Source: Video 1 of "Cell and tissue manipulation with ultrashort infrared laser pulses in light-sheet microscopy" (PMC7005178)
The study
The authors couple a femtosecond infrared laser to a multiview light-sheet microscope (MuVi-SPIM), so that chosen spots in living Drosophila and zebrafish embryos can be ablated, cauterized or photo-activated while the sample is imaged in 3D.

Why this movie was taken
It demonstrates ablation of single nuclei deep in an early Drosophila embryo, when nuclei divide without cytokinesis (syncytium). Four nuclei, about 40 µm below the surface, were laser-targeted at mitotic cycle 7. Nuclei are marked with NUP107-mRFP, a nuclear pore protein that labels the nuclear outline (shown in grey). The four panels, 1 to 4, are cross-sections of the same embryo, one per targeted nucleus; the paper's matching figure uses 40 µm thick projections with ventral down. The red dot marks the targeted nucleus and the red line its track. Stacks were taken every 90 s; the printed clock (h:min:s) runs from 00:00:00 to 01:19:30. How time zero relates to the laser exposure is not stated. Scale bar 50 µm.

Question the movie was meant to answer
Where are the laser-targeted nuclei over time, compared with the untargeted nuclei around them?

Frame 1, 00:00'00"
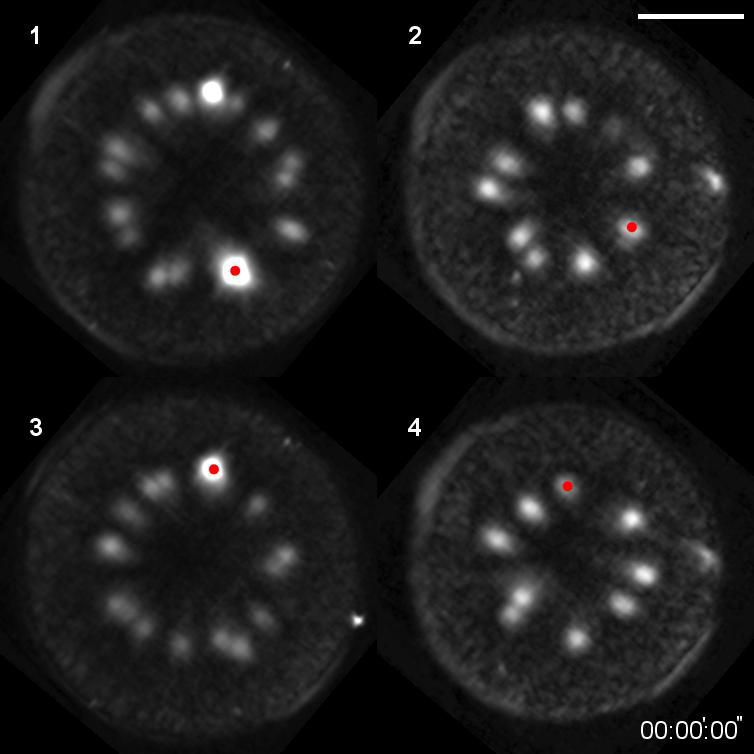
This is a Drosophila embryo at about mitotic cycle 7, a syncytium whose nuclei share one cytoplasm and divide without cytokinesis. Each nucleus, with its centrosomes and microtubule asters, forms a unit that is spaced from its neighbours. Other work shows that nuclei first spread along the embryo's long axis, then over the next few cycles move outward with the help of astral microtubules, and most reach the cortex by about cycle 10. The experiment asks whether a laser-damaged nucleus can still divide and make that journey while its neighbours do.

Here the nuclei still form a deep ring, roughly 40 µm beneath the surface, around a core with little NUP107 signal, and the outer cytoplasm holds none yet. NUP107-mRFP is concentrated in compact spots, which fits nuclei with assembled envelopes, though rims are not resolved. Close pairs could be recent sisters or nuclei overlapping in the thick projection.

The targeted nuclei still sit within the ring. Targets 1 and 3 far outshine their neighbours, whereas 2 and 4 do not. The brightness probably reflects laser-altered, fluorescent material, suggesting exposure has already happened. The unmarked bright spot in panel 1 is probably target 3, caught in an overlapping projection.

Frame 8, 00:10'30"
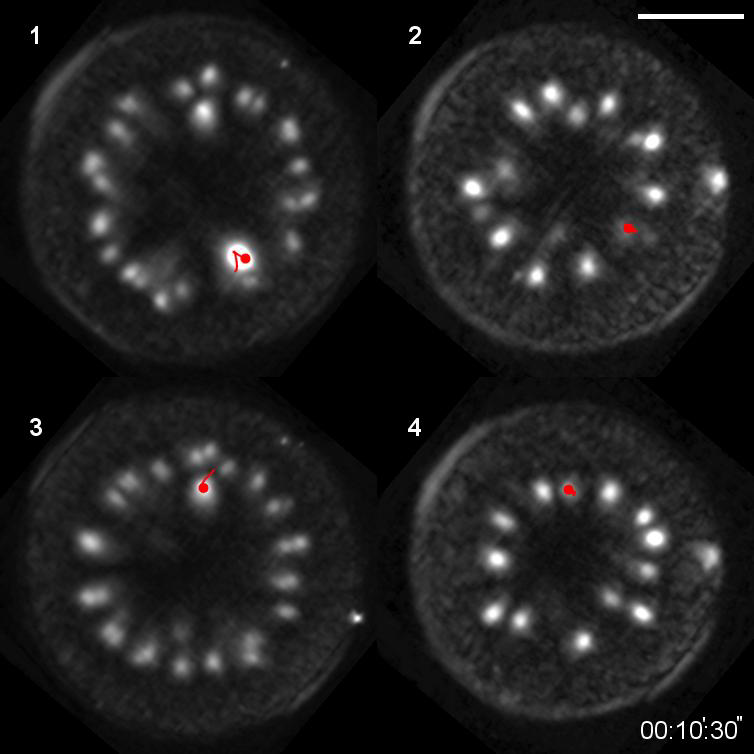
The untargeted nuclei have gone through one nearly synchronous mitosis, probably the division from cycle 7 into 8. Over the first 6 to 7 minutes their NUP107 spots blur and dim, as expected when nuclear pores come apart; in syncytial fly embryos some NUP107 is known to join the spindle matrix (PMC5004606). The ring also tightens by a few µm, perhaps as cytoplasm is drawn inward before division. Between 7'30" and 9'00", smaller spots appear, many in pairs with haze between them, which fits daughter nuclei reassembling pores. By 10'30" the ring is more crowded and has rebounded outward by up to about 10 µm, probably through astral and spindle microtubules pushing nuclei apart.

The targeted nuclei show no clear division. Targets 1 and 3 stay compact and brighter than their neighbours, although both shrink or dim. They move inward by about 8 to 10 µm up to 9'00", at first along with the tightening ring. Target 1 then swings back out by about 5 µm as neighbours rebound, whereas target 3 stays deep and now lies inside the ring. Both may be displaced by dividing neighbours or lack working asters. Targets 2 and 4 fade further and barely move. Panel 1's unmarked spot follows target 3's dimming and drift, supporting the overlap reading.

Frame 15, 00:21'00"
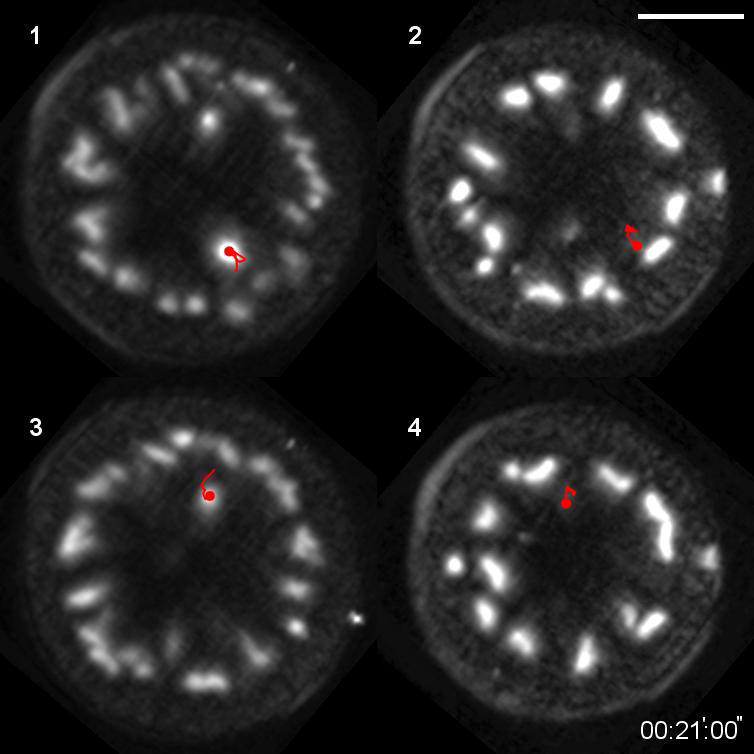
The untargeted nuclei pass through one interphase and then enter the next mitosis, probably that of cycle 8. From 10'30" to about 15'00" their NUP107 spots brighten and fill out, as expected when daughters import protein and complete their pores, while the ring widens by only about 5 µm. They then change little until 19'30". Within the next 90 s many stretch into bars together, mostly along the ring, which fits NUP107 spread over spindles or separating daughter sets. That is about 13 to 14 minutes after the same phase of the last division, and the near-synchrony suggests the shared cytoplasm's mitotic clock is intact. It runs slower than the 9 to 10 minutes known for these cycles (PMC3616919), perhaps because the embryo is cooler.

The targeted nuclei do not visibly join in. Targets 1 and 3 stay round while neighbours elongate, and they sink inward by about 7 and 3 µm; intact nuclei now lie outside target 1. Target 4 also sinks inward by about 7 µm and leaves a gap in the ring. Target 2, almost without signal, moves outward by about 8 µm but trails its neighbours, perhaps carried by cytoplasm. Damaged nuclei have probably lost the spindle and aster function that drives division and outward travel, though asters are unlabelled.

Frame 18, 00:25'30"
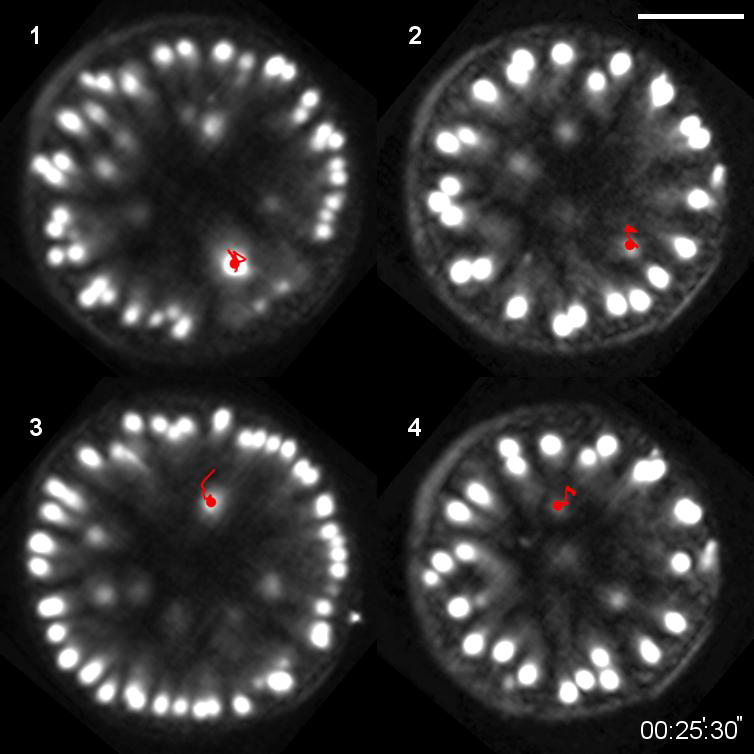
The untargeted nuclei finish the mitosis and make their biggest outward move so far. By 22'30" the bars have resolved into separate, compact spots. These brighten and round up by 25'30", as expected when daughters rebuild pores and import protein, probably now in cycle 9. The ring widens by roughly 10 to 17 µm, bringing many nuclei to within about 10 µm of the surface. Astral microtubules probably drive this, as other work indicates.

Not every untargeted nucleus goes outward. Where divisions look radial, dimmer inner spots stay behind as their likely sisters move out; these are probably future yolk nuclei.

The targeted nuclei still neither split nor join the migration. Target 3 creeps inward and targets 2 and 4 shift only a few µm, while target 1 moves back outward by about 6 µm, perhaps drawn by cytoplasmic flow. The nuclei outside target 1, which I called intact, become haze with only faint spots, leaving a gap; collateral damage or delayed reassembly could explain this.

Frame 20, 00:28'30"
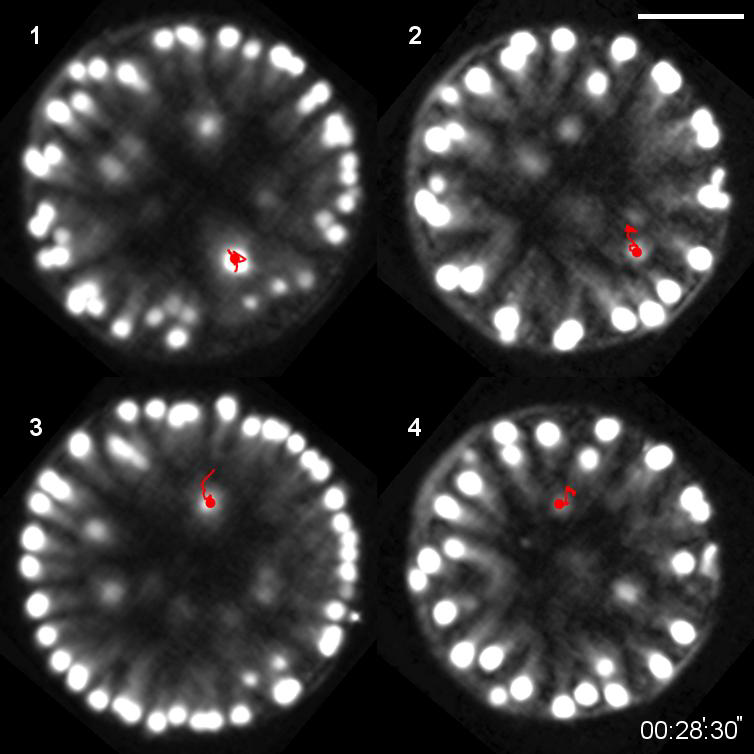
The untargeted nuclei are probably in cycle 9 interphase and still travelling outward, though the move is slowing. Their NUP107 spots stay compact and bright, with no coordinated dispersal. Most shift about 4 to 7 µm, more in the first 90 s than the second, and many now sit close beneath the surface. Faint radial streaks of NUP107 signal trail behind them, perhaps membrane-bound nucleoporins or cytoplasm drawn along with each nucleus. Slowing could mean their asters are nearing the cortex, but microtubules are unlabelled.

The dim inner nuclei largely hold their depth, which supports their being future yolk nuclei.

Targets 3 and 4 barely move and target 1 shifts only about 2 µm inward, while target 2 moves about 5 µm outward but still trails the ring. Outside target 1, the haze has given way to three small, dim spots lying about 10 µm behind their neighbours. This favours delayed or impaired reassembly over complete loss, possibly collateral damage.

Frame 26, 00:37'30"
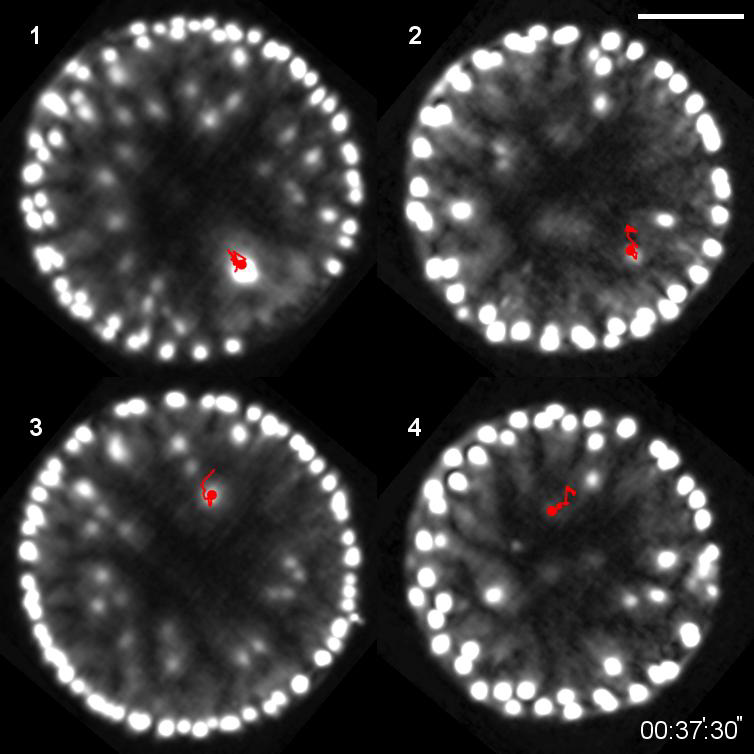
The untargeted nuclei complete another near-synchronous mitosis, probably from cycle 9 into 10, and now crowd beneath the surface as an early syncytial blastoderm. Their NUP107 bodies change little until about 31'30", stretch by 34'30", then give separate daughters by 36'00" that are compact at 37'30". Daughters come about 13 to 14 minutes after the last round. Most cortical divisions lie along the surface, so daughters fill the layer sideways while it advances only a few µm, probably nearing its limit at the cortex.

The inner nuclei, my probable yolk precursors, are still cycling: one near target 4 divides radially, its daughters ending about 20 µm apart in depth, and more dim spots fill the interior.

Targets 1 to 4 show no clear division and mostly shift about 3 to 5 µm, in differing directions, so they appear left behind. Target 1's bright body moves most, about 8 µm outward in the last 3 minutes, but stays well short of the surface. Outside it, the dim spots dissolve into haze that brightens, and no daughters reappear, leaving a cortical gap. This weakens my delayed-reassembly reading and favours lasting collateral damage.

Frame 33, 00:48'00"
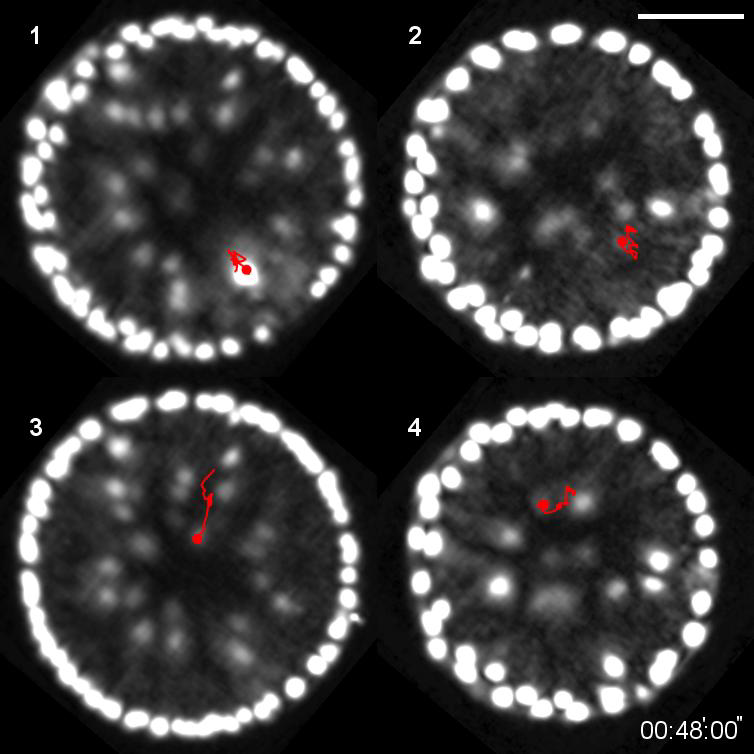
The untargeted cortical nuclei spend this interval mainly in the interphase of what is probably cycle 10. Their NUP107 bodies enlarge and brighten until about 42'00", as expected when daughters import protein and grow, then form an almost continuous layer. They barely change depth, which fits arrival at the cortex, and no clear new mitosis has begun.

Interior nuclei stay deep. Near target 3, one body stretches at 39'00" and resolves into a radial pair, probably late-separating daughters, neither of which reaches the surface.

Target 3 makes its longest move, about 20 µm inward, fastest between 39'00" and 46'30". Without working asters it may be carried by inward cytoplasmic flow, although such flows are known to weaken from cycle 7 (PMC10645513), or pushed by that nearby pair; its fading signal makes the late positions less certain. Target 1's bright body edges outward and stretches radially to about 18 by 12 µm by 42'00", then shortens again. It never resolves into two, so this is probably adjoining haze or deformation, not division. Targets 2 and 4 shift about 5 µm and do not divide.

The cortical gap outside target 1 shrinks from about 60 to 35 µm as small spots appear at its edges and brighten. My lasting-damage reading was therefore too broad: some nuclei recover late, or neighbours spread in.

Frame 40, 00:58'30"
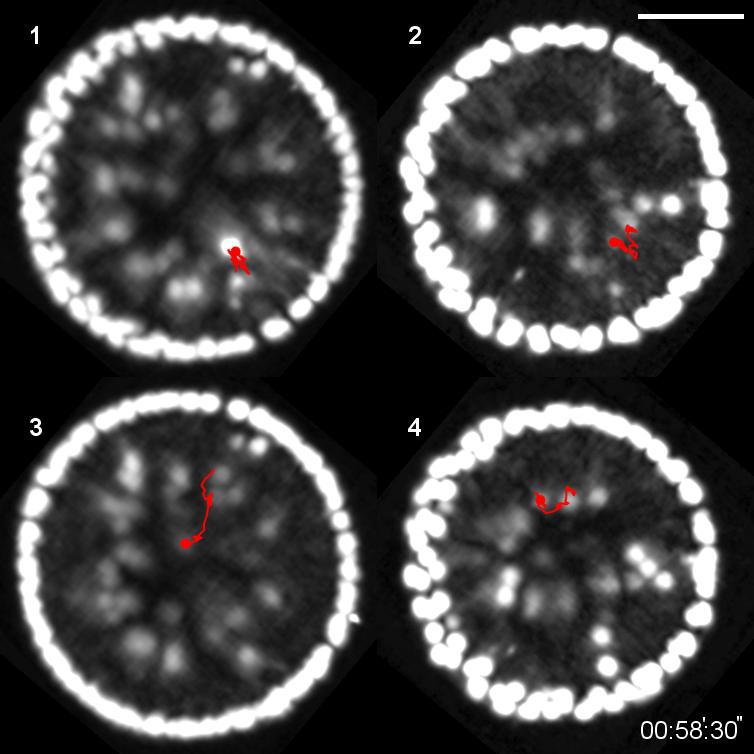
The cortical nuclei complete another near-synchronous mitosis, probably from cycle 10 into 11, about 15 minutes after the previous one; modest lengthening is known from other work on these cycles. They stretch along the surface by 49'30" and give small, separate daughters by 51'00". By 58'30" these enlarge and brighten into an almost continuous layer, as expected when they import protein. Its depth barely changes, so division now adds crowding, not outward travel.

Many interior nuclei divide at the same time, so deep cytoplasm still follows the mitotic rhythm. Some sisters in target 4's section later draw closer, from roughly 15 to 10 µm apart, perhaps because spindle remnants or asters no longer hold them apart.

The targets again show no clear division. Target 1's bright body rounds up and drops about 15 µm inward within 3 minutes, from 55'30", one of its fastest moves. Its outward stretch was therefore not a migration to the cortex, and something probably pulled or carried it back. Targets 2 to 4 shift only about 3 to 6 µm.

Outside target 1, the cortical gap largely closes, starting with this division, so dividing neighbours probably help repopulate it.

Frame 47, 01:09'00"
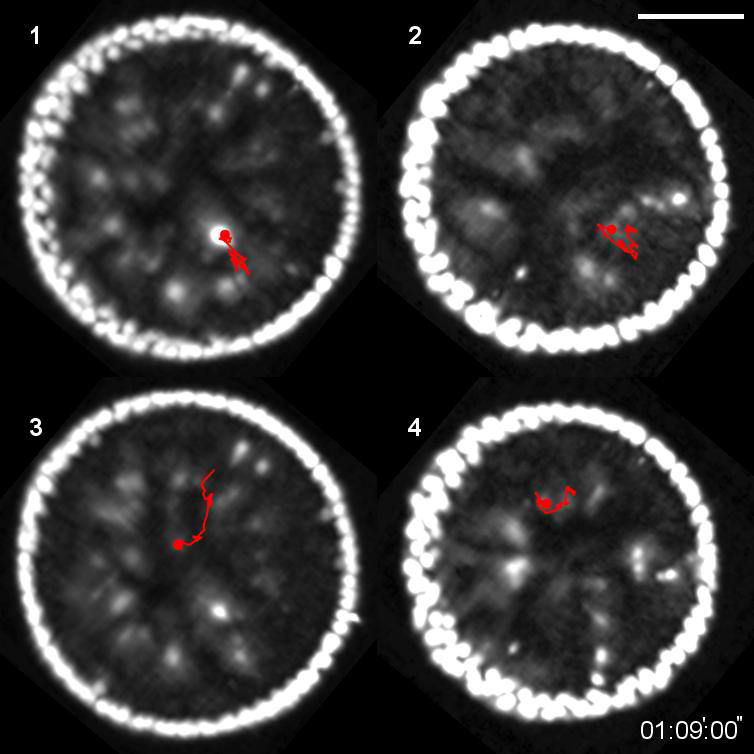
The cortical nuclei pass through another near-synchronous mitosis, probably from cycle 11 into 12, about 15 minutes after the last. Their large NUP107 bodies persist at 63'00"; by 66'00" smaller, closely packed daughters replace them, then enlarge and brighten by 69'00", as expected during envelope reassembly and protein import. Outside target 1, this division fills the remaining cortical gap.

Interior nuclei behave differently. Several deep groups in target 4's section draw together into bars by 63'00", blur by 66'00", then regain compact signal without clearly separated daughters. They probably still sense the mitotic rhythm but separate chromosomes poorly; other work shows yolk nuclei stop dividing and become polyploid around this stage. Some nearer the surface still appear to split.

The targets remain undivided. Target 1 moves about 9 µm inward, mostly in the first 90 s. Its bright body also appears in target 3's neighbouring section from about 67'30", so it is probably drifting along the embryo's long axis too. Target 2 moves inward by roughly 12 µm before the cortical division, then partly returns, probably carried by cycle-linked cytoplasmic flow. Targets 3 and 4 shift only about 4 µm.

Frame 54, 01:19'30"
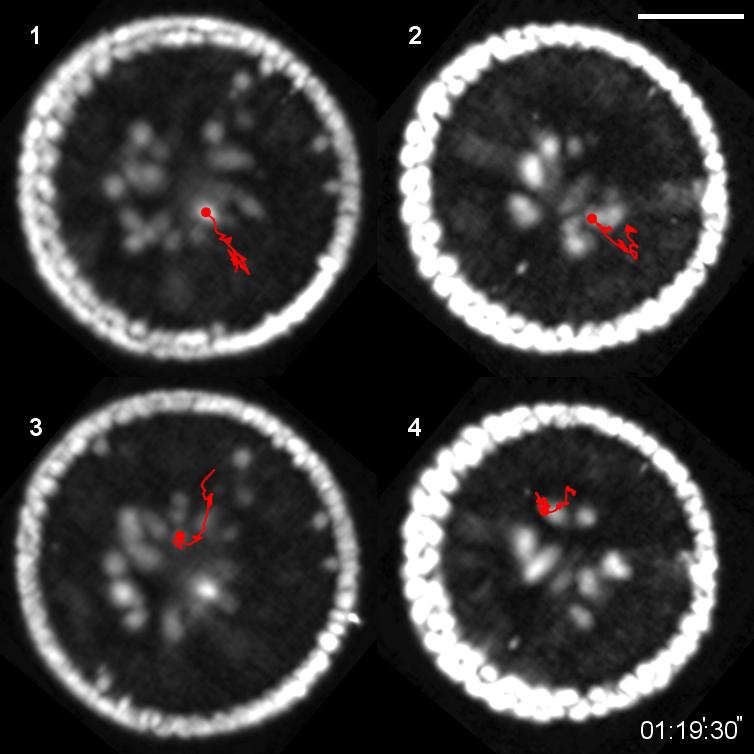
The cortical nuclei are mainly in the interphase of what is probably cycle 12, and the interior nuclei gather toward the embryo's core. The cortical layer stays at the surface as its NUP107 bodies enlarge; some outlines blur by 79'30", possibly early mitotic entry, but no new daughters are visible.

Inside, diffuse NUP107 signal resolves into larger, compact bodies by about 75'00", as expected when probable yolk nuclei rebuild envelopes. One pair in target 4's section, on the side of the embryo away from it, which I said still appeared to split, draws back into a single bar by 73'30" and then moves inward by about 20 µm. Its sisters may be collapsing together, or overlapping, after incomplete separation. Cytoplasmic flow or weakened outward aster pulling could drive this clearing of the outer yolk.

Targets 1 and 2 move inward by about 14 and 10 µm, alongside these untargeted nuclei, while 3 and 4 barely shift. Target 1 dims in its own section while staying bright in target 3's, which supports drift along the long axis. None visibly divided or reached the cortex during the movie. A deep position alone does not prove damage, since untargeted nuclei end there too; missing the earlier divisions is the stronger evidence, clearest for the bright targets 1 and 3.

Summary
The early fly embryo divides nuclei in one shared cytoplasm. Cell-cycle signals keep nuclei in step, while asters, unlabelled here, are known to space and carry them outward. Untargeted nuclei start in a ring about 40 µm deep and pass through five near-synchronous mitoses, at about 6–9, 21–22, 34–36, 49–51 and 63–66 minutes, probably taking them from cycle 7 to 12. NUP107 disperses or stretches in each mitosis, then returns to compact daughters. The ring tightens slightly before the first division, then widens with the first three rounds, most strongly at 21–25 minutes, and crowds the cortex by 37 minutes; later divisions mainly pack that layer. Some untargeted nuclei stay inside as probable yolk nuclei. They divide until about 51 minutes, separate poorly after 60, and gather toward the core by 79. The four targets show no clear division and never reach the cortex. They drift instead, inward overall but with outward excursions, probably carried by cytoplasmic flow and neighbours.

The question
The targeted nuclei stay in the interior and all end deeper than they began, with net shifts of about 15–36 µm, while most neighbours' descendants move outward to the surface. In cross-section they go from about 36–46 µm to about 13–26 µm from the embryo's axis. The start frame shows targets and neighbours in one ring. By 21'00" neighbours lie outside targets 1, 3 and 4; by 37'30" most are cortical; at 79'30" the targets remain deep. The movie answers position clearly for bright target 1 and early target 3, less securely for faint 2 and 4 and for late target 3. Movement along the long axis is largely hidden, although target 1 appears to drift into target 3's section after about 66 minutes. It answers only partly whether ablation caused this, because untargeted yolk nuclei also stay deep and there is no unexposed control. Missed early divisions support damage.

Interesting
First, the cortex outside target 1 has a gap at 37'30" that largely closes by 58'30" and fills by 69'00". Collateral damage followed by repopulation from dividing neighbours is likely (moderate confidence). Tracking lineages with a histone marker, with sham exposures, would separate neighbour spreading from late recovery.

Second, some interior sister nuclei draw back together after about 55 minutes, and groups form bars by 63'00". Failed separation could make yolk nuclei polyploid (low to moderate confidence, since projections overlap). Labelling chromosomes and tubulin and measuring DNA content would test this.

Third, the targets move in bursts: target 3 sinks about 20 µm at 37'30"–48'00", target 1 edges outward and stretches before dropping about 15 µm at 55'30"–58'30", and target 2 moves inward before the fifth mitosis, then partly returns. Nuclei lacking aster anchorage may act as passive tracers of cycle-linked flow (low confidence, since flows are known to weaken from cycle 7, PMC10645513). Comparing them with injected beads, and disrupting cortical myosin contraction, would test it.

